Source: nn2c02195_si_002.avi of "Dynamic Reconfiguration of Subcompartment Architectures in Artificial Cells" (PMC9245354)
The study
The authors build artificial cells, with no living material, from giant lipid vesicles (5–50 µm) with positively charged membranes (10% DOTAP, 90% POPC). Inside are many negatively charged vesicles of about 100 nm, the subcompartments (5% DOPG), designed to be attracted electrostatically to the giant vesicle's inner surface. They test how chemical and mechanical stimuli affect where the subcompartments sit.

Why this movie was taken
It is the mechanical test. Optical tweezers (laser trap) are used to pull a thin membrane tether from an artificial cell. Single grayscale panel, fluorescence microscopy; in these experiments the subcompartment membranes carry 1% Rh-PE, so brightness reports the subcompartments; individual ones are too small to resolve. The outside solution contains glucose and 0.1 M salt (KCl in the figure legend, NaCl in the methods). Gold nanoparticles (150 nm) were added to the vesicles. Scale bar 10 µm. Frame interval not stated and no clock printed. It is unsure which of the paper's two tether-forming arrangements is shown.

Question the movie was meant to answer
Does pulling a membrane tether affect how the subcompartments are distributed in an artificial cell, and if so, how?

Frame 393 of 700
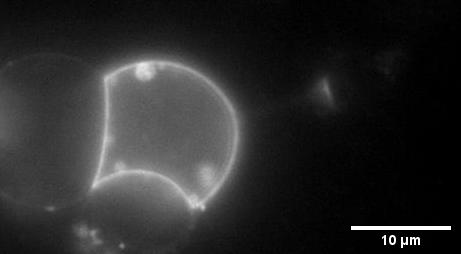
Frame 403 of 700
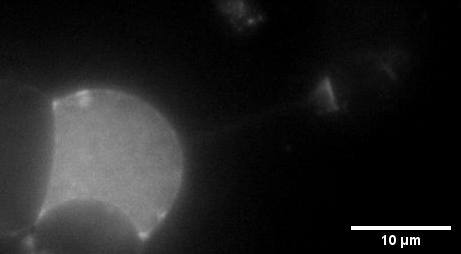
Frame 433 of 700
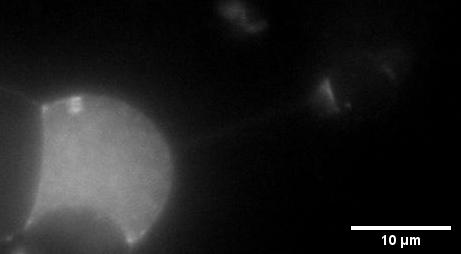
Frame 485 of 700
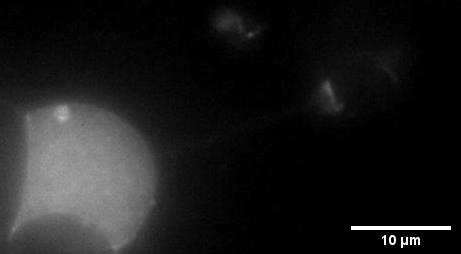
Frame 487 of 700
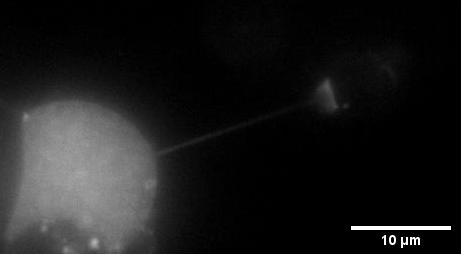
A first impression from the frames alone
The patch at the tether end keeps its bright Rh-PE line while the parent cell loses its rim. Seen: the patch shows a bright line at the contact in 379-393. It still does at 403, 433 and 487, when the body's rim has gone, and it is dim but present at 699. Inference: the patch shares a continuous membrane, so roughly the same tension, but its small lumen connects to the body only through a thin tube. If the line is bound subcompartments, its survival argues against tension alone as the cause and favours something in the body's lumen, such as salt, although ions should eventually pass along the tube. The line could instead be fused rhodamine lipid or an aggregate trapped in the adhesion zone. It acts as an accidental internal control.

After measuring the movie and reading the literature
Pulled-off membrane piece stays lined while parent empties
In one artificial cell stretched by a thin membrane thread, the glowing layer on the main body is lost within about ten movie frames, but one small piece of the same cell at the other end of the thread keeps its bright line for at least 80 further frames.

What this movie cannot test comes first: the composition of the bright line, whether the tether is open, whether salt entered, and elapsed time. It is one cell and one event.

This artificial cell begins with negatively charged vesicles lining its positively charged membrane, including where it presses on dim neighbours. As it is pulled, a small cone of its own membrane stays stuck to the right-hand neighbour, joined by a neck at frame 363 and by a thin thread from 371.

The body then releases its lining. Between frames 395 and 403 its rim-to-lumen ratio falls from 1.47 to 0.91 and its lumen brightens. Both contacts with neighbours still in view do the same: the left line falls from 58 counts to 12 and then to nothing, the bottom line from 52 to nothing. Meanwhile the cone's line hardly changes: 40±4 before, 35±2 just after, 42±2 at 413-433, 37±3 to 485; its total signal is 46.3k before and 46.4k after. Artificially deleting 80% of the line is detected, so a body-like loss would have been seen. The first reader's central observation is confirmed.

Measurements against it: the cone dimmed by about a third at 371-373, before release. After a focus step at 487 the line broadens and falls to 14 counts, and at 659-689 an evenly filled cone fits almost as well. Total cone signal ends 26% below its 461-485 value, more than the body lumen's 8% fall. Defocus or slow release could explain this; a distinct line is secure to 485, not 699.

What does it mean? Two of two body contacts emptied, so sticking to a neighbour is not enough to hold the lining. My favoured reading (40%) is bound subcompartments in a segment poorly connected to the body. A jammed or fused deposit in the contact is close behind (35%): bright bodies inside the cell survive, and a three-way junction briefly does. The authors' charge-segregation idea also predicts retention, but the cone gains no signal and is, by my estimate, too small a sink.

The step to a lumen agent such as salt is untested. The comparison speaks against uniform tension as sufficient, no more. The paper's ion assays were negative, without tethers, and an open tube should pass ions within seconds. Closed tethers are documented for separate vesicles in the parent method, not for a segment like this.

The paper prints these frames in Figure 5d,e, plots only the body, and never discusses the patch; its scheme draws retention in the tether. Its second tether cell does not show the far end. What remains new is a neglected internal comparison, not a mechanism. Separate lumen and membrane dyes, and bleaching the patch, would decide.

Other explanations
1. Trapped aggregate, fused or hemifused Rh-PE, or vesicles jammed in the contact disc (about 35%). For: bright bodies inside the cell survive release, and the body's upper-left three-way junction briefly stays brighter than the contact beside it (ratio 1.31 at 401, 1.20 at 403, 1.06 at 433, 0.83 at 485). Against: 2 of 2 larger contacts lose the line completely; the patch line is smooth rather than punctate. One dye cannot exclude it.
2. The authors' charge-segregation idea: DOTAP with bound subcompartments gathers in tether and patch (about 15%). For: it predicts patch retention. Against: patch total does not rise at release (46.3k to 46.4k), and patch plus tether is only about 4% of body area by my estimate, so even twofold enrichment would remove under 10% of the body's DOTAP (inference).
3. Geometry or focus only (about 10%): the patch lumen is thin (about 3 um against about 13 um), so a residual layer shows there more easily. For: the line is broad and weak after 487. Against: before that its absolute amplitude is unchanged while body contacts lose about 46-56 counts, and simulated loss would have been detected.
4. Local event in the body such as laser and gold-particle heating or a transient pore: a version of the lead. Projected width fell only 137 to 130 px, which focus could also give. Cannot tell.

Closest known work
Nearest: PMC9245354 (source, opened): same recording in Fig. 5d,e; body release plotted, patch visible but ignored; scheme shows retention in the tether. Left as new: the measured comparison of patch, free rim and two contacts across release.
PMC5951844 (Bolognesi 2018, opened), the cited method: vesicle-vesicle tethers are closed, with no calcein or Rh-PE exchange over 20 min. Same: tweezers, electrostatic contacts, contents separate along a tether. Differs: two separate vesicles, no subcompartments, no release. It makes a closed tether plausible, not proven, here.
PMC13108542 (Mg2+ and temperature control of subcompartments, opened by search terms): cites the source; the passages returned describe no pulled membrane tether or patch retention.
PMC6334941, PMC3211838, PMC3879231 (transport along, or size of, membrane tubes): search abstracts only, not opened.

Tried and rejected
Rim loss as pure defocus: rejected (M/L below 1, lumen rise, no return). Line as the bright base of a filled cone: rejected for 387-485, nearly adequate by 659-689. Adhesion alone protects: rejected by 2 of 2 body contacts. Fit too insensitive to see a loss: rejected by deletion test. Uniform bleaching as sole cause of late patch decline: insufficient. Tether brightness as a timing marker: rejected, since it jumps from 3 to 12 counts at 485-487 with a focus step and is 6 at 519. Circle-fit radii in a check were unstable and not used; its frame-371 rim value is a failed fit.

